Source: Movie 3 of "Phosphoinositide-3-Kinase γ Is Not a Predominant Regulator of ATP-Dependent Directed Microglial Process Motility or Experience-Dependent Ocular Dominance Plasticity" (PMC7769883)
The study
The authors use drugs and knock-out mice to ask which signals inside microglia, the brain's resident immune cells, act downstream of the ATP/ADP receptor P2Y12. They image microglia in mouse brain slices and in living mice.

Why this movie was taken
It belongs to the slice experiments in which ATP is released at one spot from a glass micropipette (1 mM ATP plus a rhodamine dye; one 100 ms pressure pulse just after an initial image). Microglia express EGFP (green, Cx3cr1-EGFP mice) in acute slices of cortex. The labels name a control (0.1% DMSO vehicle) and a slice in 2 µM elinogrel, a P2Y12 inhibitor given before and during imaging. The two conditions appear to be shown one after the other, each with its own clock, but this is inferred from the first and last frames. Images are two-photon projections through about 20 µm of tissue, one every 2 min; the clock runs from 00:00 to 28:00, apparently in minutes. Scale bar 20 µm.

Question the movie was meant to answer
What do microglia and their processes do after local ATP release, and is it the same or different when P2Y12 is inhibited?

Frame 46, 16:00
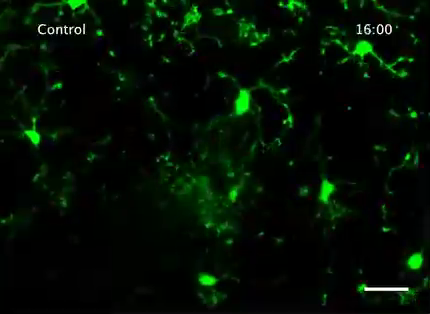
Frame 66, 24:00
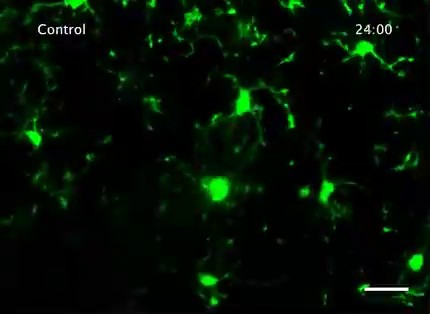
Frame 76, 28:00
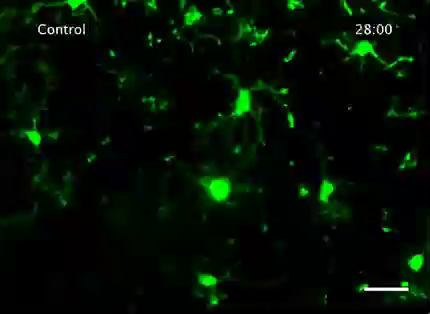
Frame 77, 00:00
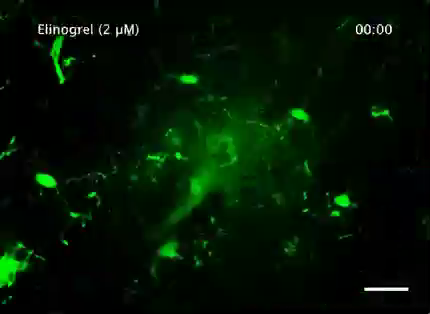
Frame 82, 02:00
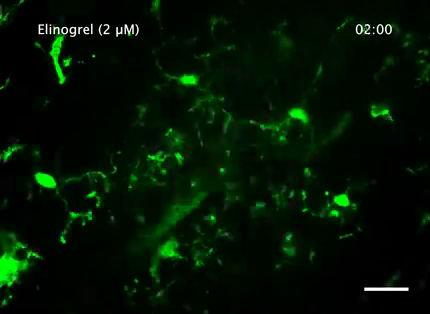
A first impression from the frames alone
The patch of tips passes through an open, lobed stage and then compacts abruptly into a solid ball. Tips drift in loosely for about 16 min. At 18:00 they form an open, U-like patch, at 20:00 a lobed cluster with a dimmer interior, and by 22:00 a compact ball that then stays stable. The outline shrinks while the interior fills, and this late step is quicker than the earlier approach. Climbing a fading gradient from a 100 ms puff does not obviously predict a late, fast collapse. Inference: a second phase may exist in which touching tips adhere and contract together, or relay ATP to each other. It may be mechanically distinct from P2Y12-guided approach. The simple alternative is that all fronts happen to arrive at about the same time.

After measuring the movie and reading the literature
Microglial tips close a ring, then compact
After a puff of ATP, tips of brain immune cells gather into an open patch that shrinks into a small ball within about 3 to 6 minutes in most responding slices; whether touching tips pull each other together is untested.

What cannot be decided comes first. Nothing in these movies separates tips pulling on each other from tips arriving, stacking in depth or entering the pipette. Mechanism is untested.

The sequence itself is real. After an ATP puff, microglial tips in the control slice form an open patch at 18 min, a lobed cluster at 20 and a ball by 22. The centre brightens about ninefold between 16 and 22 min while patch area falls from 357 to 167 um2 between 18 and 24. Images are 2 min apart and the ball is near display maximum, so 'abrupt' and 'solid' are partly sampling and clipping. The fastest inward shift here is at 14-18 min, before the open patch is complete.

It repeats. A ball forms in 8 of 8 slices where neither P2Y12 nor all PI3K was blocked, late with PI3Kg knock-out and IPI-549, and in 0 of 3 blocked slices. A ring or arc is clear in 4 of 8. Patch area rises and then falls 1.7-3.2 fold within 2-6 min in 6 of 8; not in Movie 4 control or IPI-549. It is measurably absent with P2Y12 knock-out.

Is the last step different in kind? Evidence is mixed. A constant-speed model seeded from Movie 5 gives at most 2.0 um/min and an area fall over 7-10 min; the movie shows 3.0 um/min and a fall in 4 min. So convergence at unchanged speed does not explain that slice. Yet a clear speed-up at fixed radius appears in 1 of 5 slices, a weaker one in 2 and no sustained one in 2, and in Movie 5 it begins about 4 min before the hole closes. Motion also continues 1-3 min after closure in Movies 1, 5 and 11, which favours contraction or late arrivals. In one slice, nearby tips stall rather than join the ball, against relay.

The source paper shows arc and ball as stills (Figs 1A, 4A) and plots convergence that peaks then declines, which it attributes to pipette entry; the centre is excluded from velocity. The nearest earlier paper reports synchronized circular convergence with a mean speed (PMC4634193). What remains new is the late area fall and the slice-dependent speed-up.

My judgement (inference): guided convergence with late acceleration, pile-up and pipette entry, 60%; contraction of touching tips, about 22-25%. Sparse single-tip 3D tracking with adhesion or myosin blocked after the patch forms would decide.

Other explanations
1. Adhesion and contraction of touching tips (about 25%). For: post-peak area fall in 6 of 8 slices; Movie 5 exceeds the constant-speed model; continued inward motion after closure; faint strands across the ring in Movie 5. Against: speed-up precedes central closure in Movie 5 and is clear in only 1 of 5 slices. Lateral contact may occur earlier and cannot be dated. Cytochalasin D blocks the whole response and does not isolate this step.
2. Relay of ATP between tips (about 5%). For: near-simultaneous arrival in Movie 5. Against: in Movie 11 control (1 slice) tips left of the ball stall instead of joining it. No sensor.
3. Speed set only by distance (about 5%). Against: in Movie 5 speed at the same radius changes 2-3 fold with time. A gradient changing with time is not excluded.
4. Projection/compression artefact only (about 5%). Against: repeats at 1-min sampling in independent slices; it still contributes to 'solid' and 'abrupt'.

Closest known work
Nearest: PMC4634193 (opened). Processes converge on a 2Me-ADP pipette in a synchronized circle at a mean 1.30 um/min in controls; some stop and retract. Same: synchronized ring, similar early speed, stalling tips. Left as new: rise and rapid fall of patch area at the end (6 of 8 slices) and a clear late speed-up at fixed radius (1 of 5).
PMC6916289 (opened): 'clear area' closes on an ADP pipette in about 15 min; nothing on post-closure shrinkage in passages read.
PMC10929239 (opened): APOE3 microglia converge at an ATP pipette by 30 min; velocity only.
PMC7798195 (opened): process extension and membrane potential; nothing on collapse in passages read.
PMC7781602 (abstract only): diffusive relay theory, not microglia.

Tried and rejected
Ridge tracking has a penalty favouring 1.5 um/min and follows static structures; not used as evidence. The first Movie 1 kymograph had wrong time spacing; resampled in checks. Movie 4 control was too sparse for flow. EGFP conservation is not testable (display range, maximum projection). Flow was validated on smooth contraction, not merging tips. The constant-speed model uses Movie 5 positions only and its area is not on the movie's intensity scale. Searches found no separate compaction phase; they cover titles and abstracts of open papers.

